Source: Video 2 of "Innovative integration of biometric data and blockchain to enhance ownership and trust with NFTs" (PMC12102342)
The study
The authors isolate cells from urine of healthy human donors, reprogram them into induced pluripotent stem cells (iPSCs) by electroporating plasmids, and apply a cardiomyocyte differentiation protocol (CHIR 99021, then IWP2, in RPMI/B-27 medium). Images and data from the cells are then recorded as digital tokens (NFTs).

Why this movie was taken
It is part of the basic characterisation of the cells at the end of differentiation. It is a single greyscale field of a living culture, recorded with the video function of a microscope; it looks like transmitted light (phase contrast), with no fluorescent marker apparent. No drug or stimulation is mentioned. The protocol uses 12-well plates coated with Matrigel or gelatin. The day of culture, frame interval, duration and scale are not given, and no clock or scale bar is seen in the two frames available.

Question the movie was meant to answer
What, if anything, do the differentiated cells do over time without stimulation, and where in the field?

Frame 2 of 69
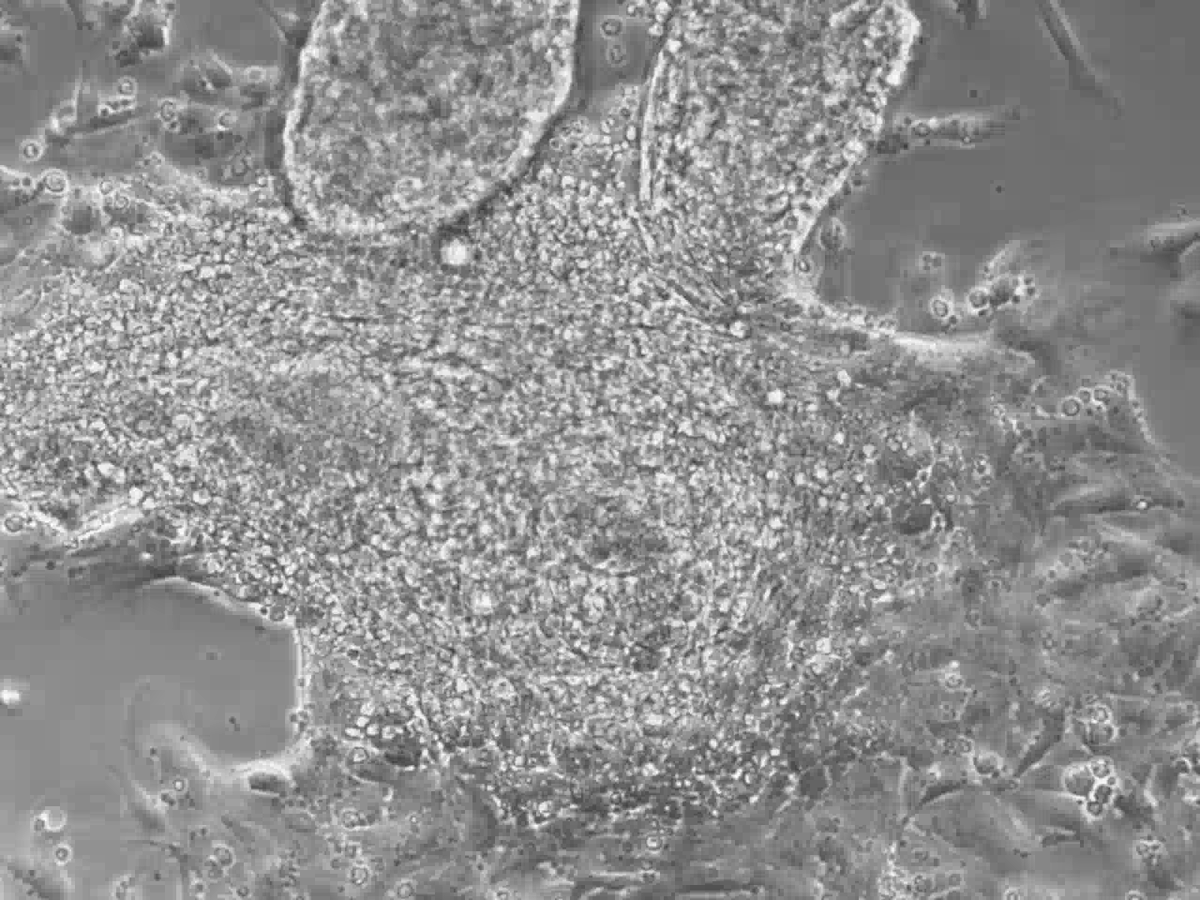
The culture is a mixed tissue grown from a donor's reprogrammed urine cells and pushed toward heart muscle: CHIR 99021 first activates Wnt signalling to favour mesoderm, then IWP2 blocks Wnt secretion so that mesoderm can become cardiac. Here the cells have packed into a dense, probably multilayered sheet, whose crowded, refractile cells contrast with flat, spread cells along its lower and right margins, probably fibroblast-like or other non-cardiac derivatives. Two thick lobes with sharp bright borders rise from the sheet's upper side, and strands run from the base of one into the sheet, suggesting aligned cells or matrix under tension. Bare substrate lies beside the tissue, and rounded cells scattered around it are probably dead or detaching.

In other iPSC-derived cardiomyocyte cultures, pacemaker-like activity triggers action potentials; calcium entry releases more calcium from the sarcoplasmic reticulum, myosin pulls on actin, and gap junctions spread the beat between neighbours. The movie asks whether this tissue does so unprompted, and which parts move. A single still cannot show whether the tissue is contracting or relaxed, and without a marker, cell density alone does not identify cardiomyocytes. Rhythmic, repeated shortening that returns to this starting shape would be the functional evidence.

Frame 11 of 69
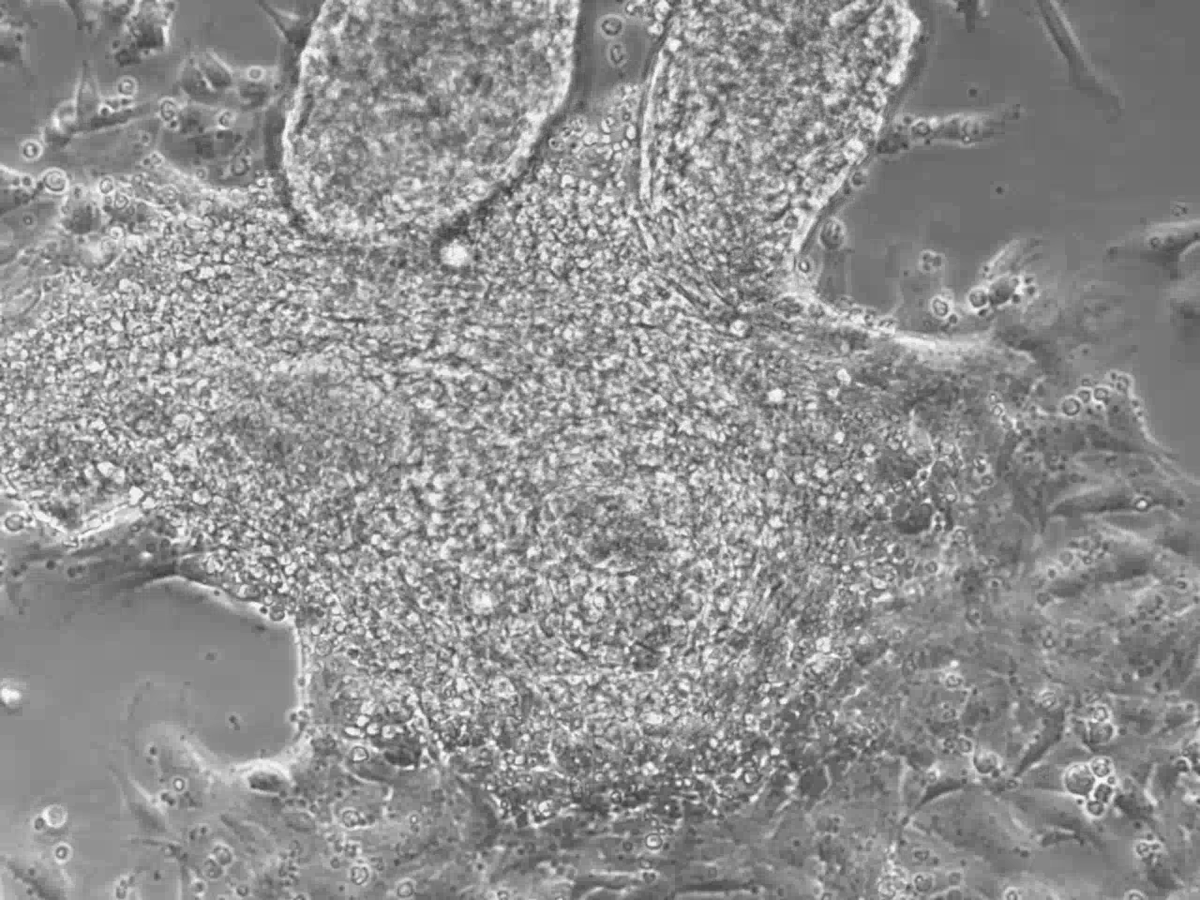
The second lobe contracts once and relaxes, a clear twitch with no stimulation. It lies at rest through frame 4, starts to draw back at frame 5 and is fully pulled in at frame 6, when the tiny rounded cell in the notch at its base is swallowed by the bowing edge. By frame 9 the notch and that cell are back. The sheet below this lobe is dragged toward it and then returns. The flat marginal cells make no matching movement, so the dish was not simply jolted. This fits coupled cardiomyocytes that release calcium together, shorten as myosin pulls on actin, and relax as calcium is pumped away, although calcium is not imaged here.

The first lobe stays almost still during this twitch. Its rim makes only a very small settling movement at frames 2 to 3, possibly the end of an earlier beat of its own, but heavy compression in those frames leaves that a guess. One twitch shows contractility in the second lobe, not yet a rhythm.

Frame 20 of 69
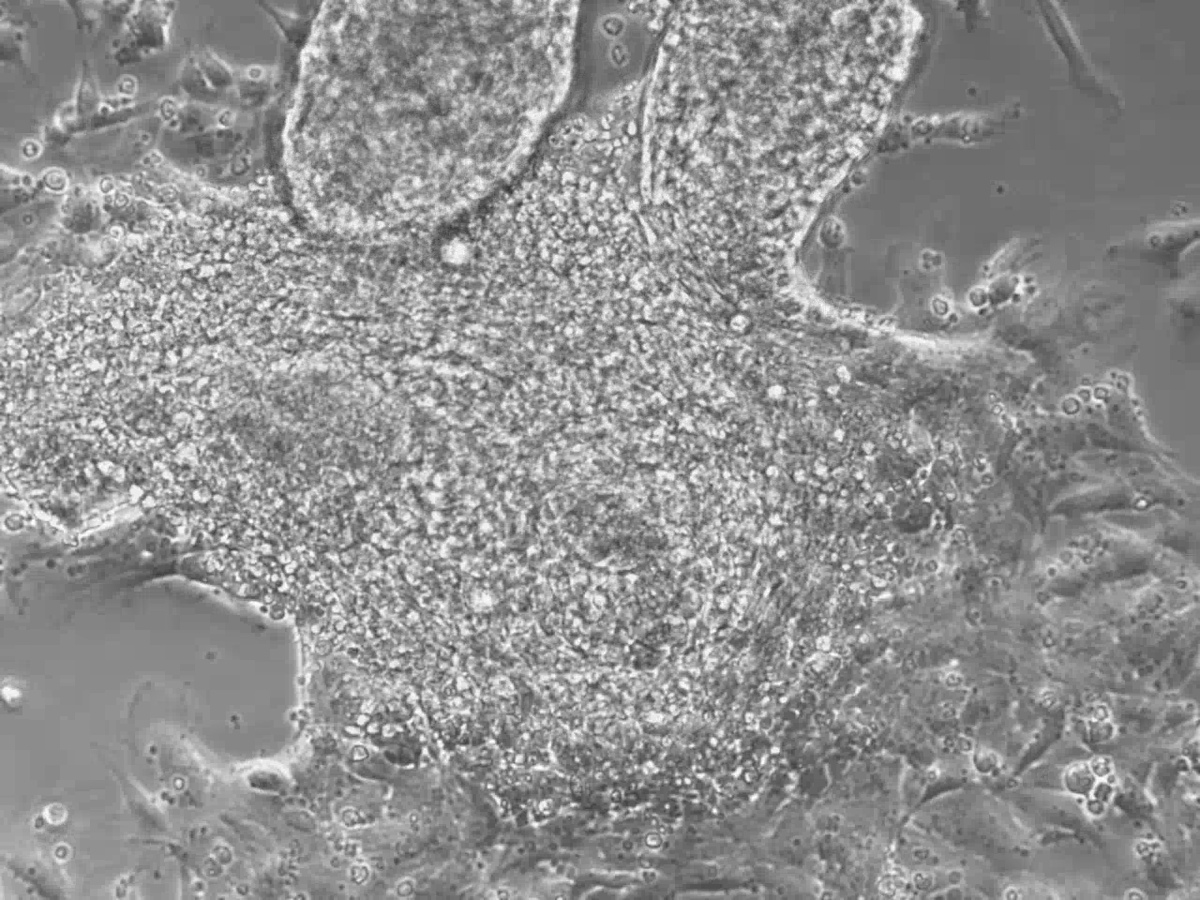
The two lobes contract one after the other, so this tissue contains two contracting regions that need not fire together. The first lobe goes first: at frame 16 its lower rim draws back and sharpens, and the bright rounded cell below it follows, peaking at frame 17 with a shift of roughly a ninth of that cell's width. The second lobe does not move at this point. While the first lobe is recovering, the second starts at frame 19 and by frame 20 is fully pulled in, its notch bowed into a smooth curve and the tiny rounded cell there lost against the edge.

Each lobe drags its own side of the sheet, and the sheet between them moves twice. The flat marginal cells stay out of both events. The second lobe now repeats its twitch of frame 6 after about 14 frames, which suggests a rhythm. A gap of about three frames could mean separate pacemaker-like groups, or very slow conduction from the first lobe to the second; this one pair of beats cannot tell.

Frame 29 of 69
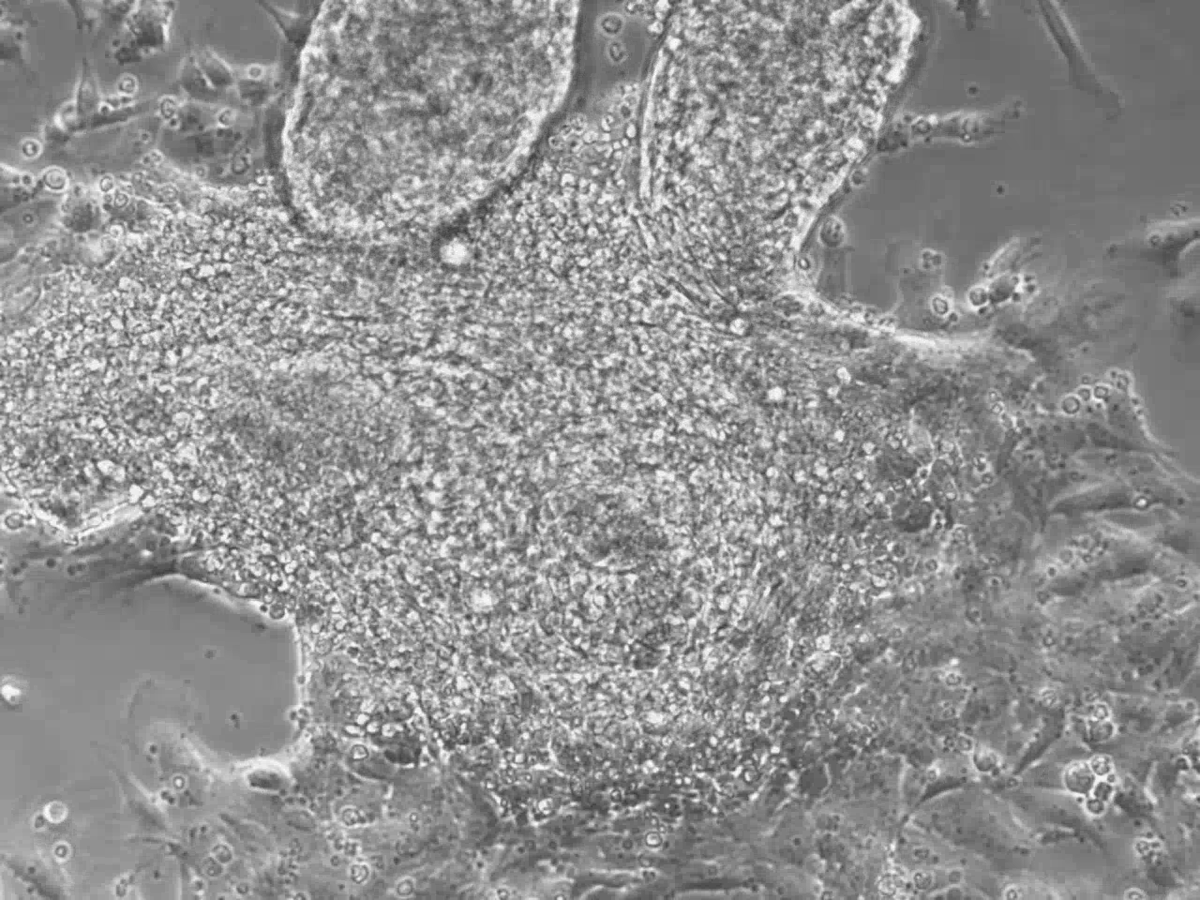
The second lobe relaxes and the whole tissue then rests. At frame 21 the lobe is already about half recovered. At frame 22 the tiny rounded cell at the notch is reappearing, and by frame 23 the angular notch and the strands are back and the sheet below has eased away from the lobe. The first lobe, which had contracted three frames earlier, has only a small residual shift left, part of which may be a tug from its neighbour. From about frame 24 to 29 neither lobe visibly moves.

Shortening took about two frames and recovery about three, an asymmetry fitting cardiac-type muscle, where calcium release is abrupt and its removal by the sarcoplasmic reticulum pump and sodium-calcium exchanger is slower; elastic recoil of stretched matrix and neighbours probably helps. Return to the same shape argues against cell migration or tearing. The quiet that follows is probably a diastole-like pause in which pacemaker-like cells drift back toward threshold. The flat marginal cells remain still.

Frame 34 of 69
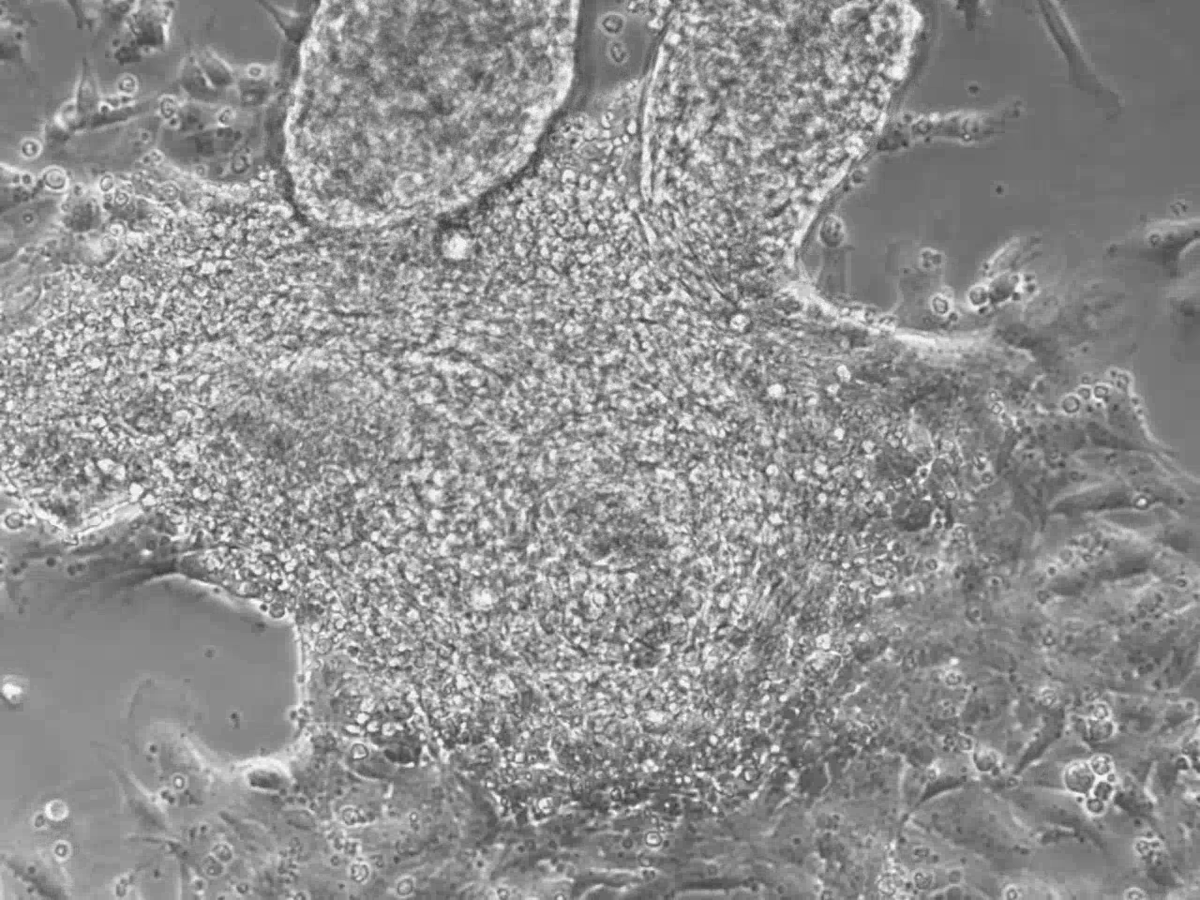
Both lobes contract again, this time almost together. The tissue rests through frame 31. The first lobe begins to move at frame 32 and is clearly drawn back at frame 33, with the bright cell below it following. The second lobe has only started at frame 33, and by frame 34 its notch has bowed into a smooth curve.

The second lobe's twitches near frames 6, 20 and 34 are about 14 frames apart, whereas the first lobe's near 17 and 34 are about 17 apart. Both are therefore beating without stimulation, but at different intervals, and the first lobe's lead has shrunk from about three frames to about one. That is hard to explain by one pacemaker with a fixed conduction delay. Two pacemaker-like groups with little effect on each other explain it better, though conduction that varies from beat to beat is still possible.

With the beats overlapping, the sheet between the lobes is pulled further than at frame 17 or 20, as expected if their pulls add. The flat marginal cells stay still.

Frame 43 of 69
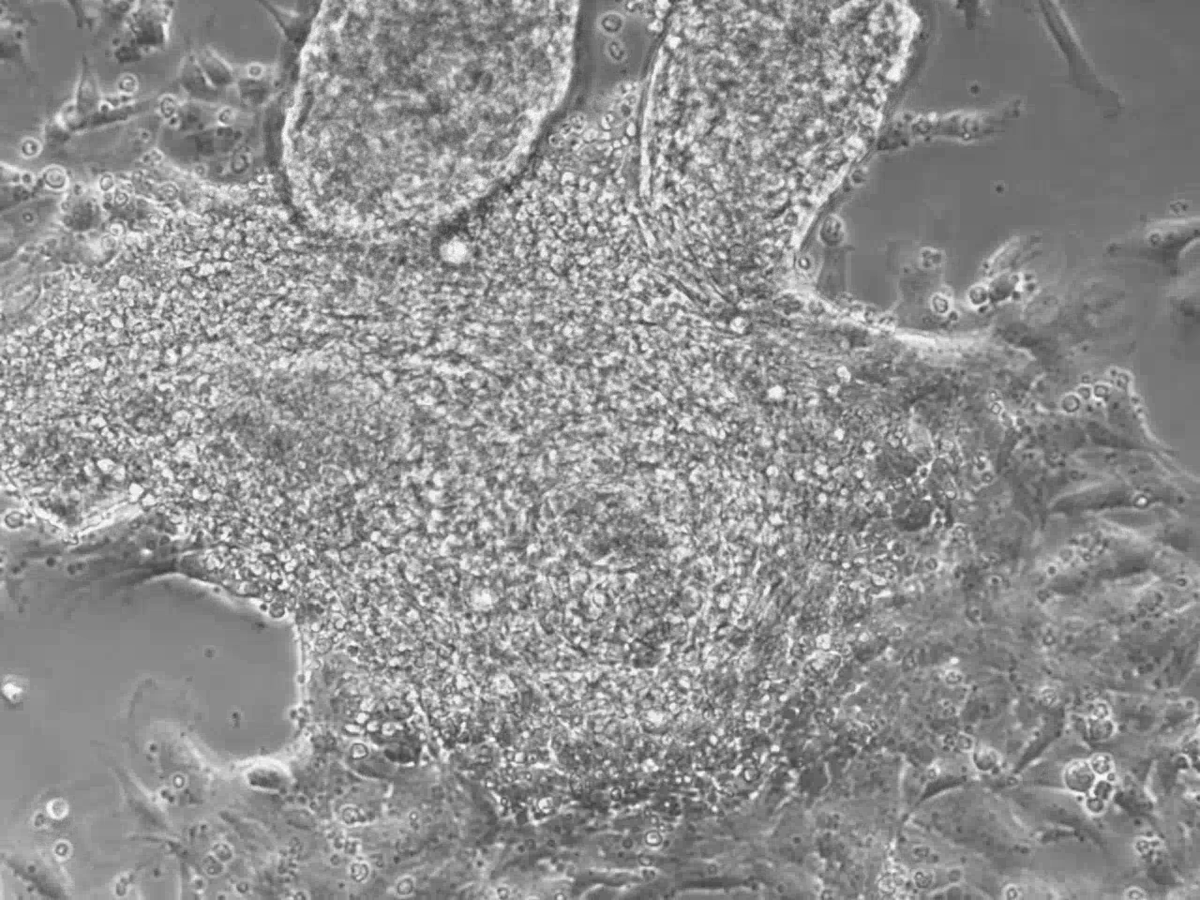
Both lobes relax from their overlapping contractions and then rest. The first lobe is already slackening at frame 35, while the second is still fully pulled in. By frame 36 the second is more than half recovered, at frame 37 the tiny rounded cell at its notch is visible again, and by frame 38 both have their resting shape. The bright cell below the first lobe and the sheet slide back with them.

Recovery again takes about three frames from the peak, as expected if calcium removal and elastic recoil are similar in each beat. The lobes relax together here because they contracted nearly together, so the shared timing does not show that they are electrically coupled.

From frames 38 to 43 neither lobe moves, probably a diastole-like pause while pacemaker-like cells slowly depolarise toward threshold. If each lobe keeps its own interval, the second should beat near frames 48 to 49 and the first one or two frames later, which would reverse their order.

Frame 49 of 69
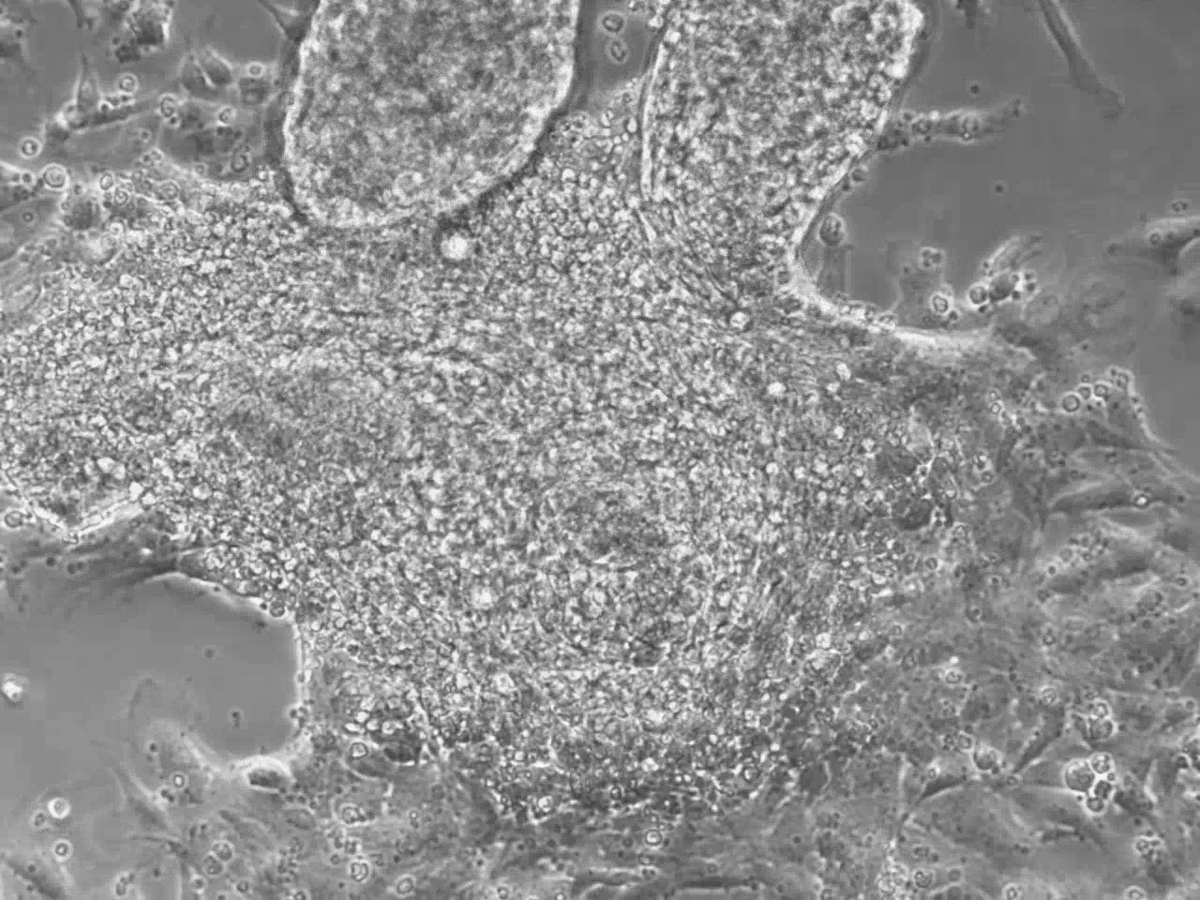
The second lobe contracts close to the time its own rhythm predicts, and the first lobe follows closely. Both rest through frame 47. At frame 48 the second lobe is already drawing back and the tiny cell at its notch is disappearing, while the first lobe has moved only slightly, part of which may be a tug through the sheet. By frame 49 the second lobe's notch is fully bowed, and the first lobe's rim has sharpened and drawn back with the bright cell beneath it.

The order has therefore switched: the first lobe led at frames 16 to 20 and slightly at 32 to 34, and now the second leads by about half a frame. A single pacemaker in the first lobe driving the second would not give this. Two pacemaker-like groups with different intervals, drifting past each other, explain it simply, with cardiomyocytes in each lobe reaching threshold on their own schedule. A half-frame lead is at the limit of the sampling, so the reversal itself still needs another beat. The flat marginal cells again stay still.

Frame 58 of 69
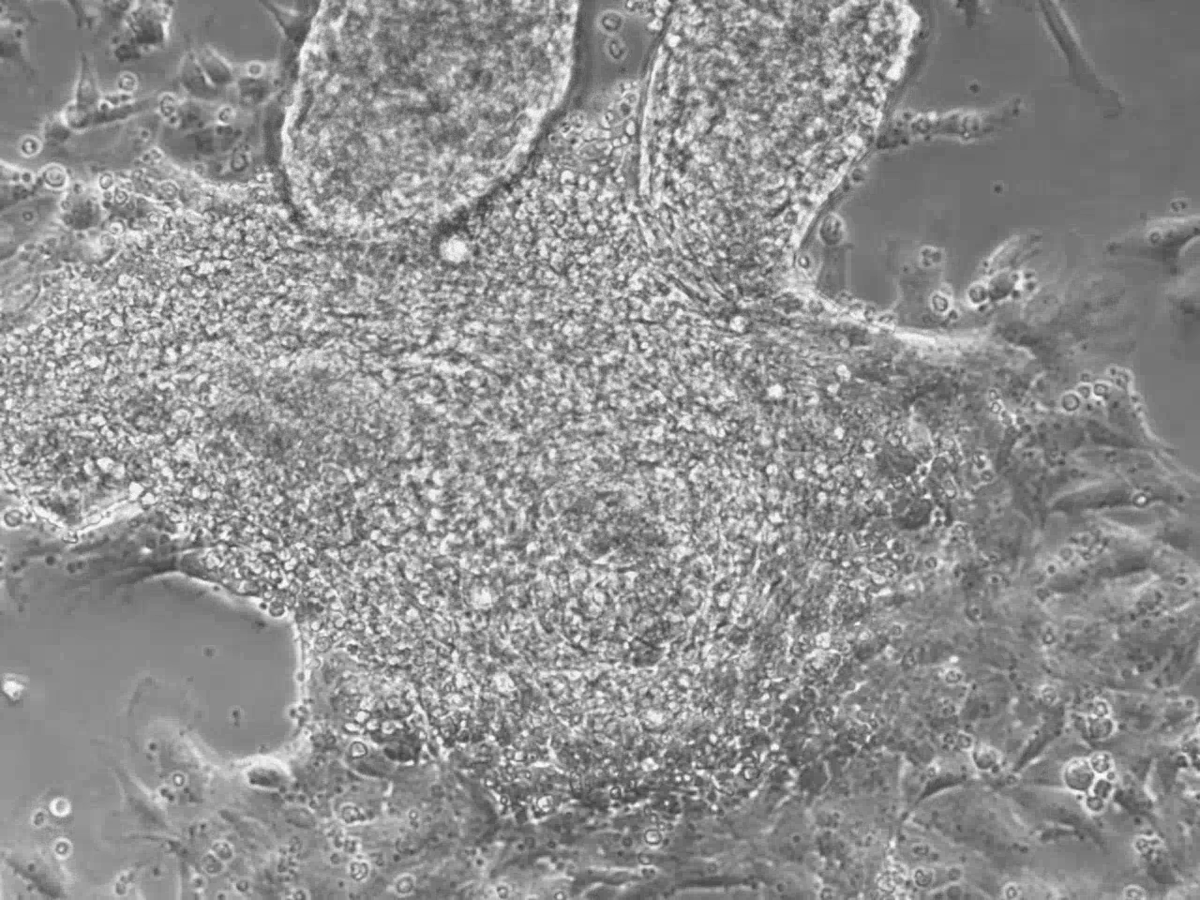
The two lobes relax slightly out of step and then rest. At frame 50 the second lobe is already letting go while the first reaches its peak. By frame 51 the second is largely recovered, and at frame 52 the tiny rounded cell is clear again in its angular notch. The first lobe's rim and the bright cell below it return mainly at frames 51 to 53, about a frame later.

At frame 50 the sheet between the lobes has been pulled about as far as the sum of the separate pulls at frames 17 and 20. The dense sheet below lengthens by a little under one percent as the first lobe's tip shortens by about one percent. Most of the sheet's movement is thus probably passive stretch from the lobes, not shortening of its own, though weak contraction there would be masked.

From about frame 55 to 58 both lobes are nearly still, in the pause before their next beats. The return to one resting shape shows reversible shortening without visible lasting remodelling. The flat marginal cells remain quiet.

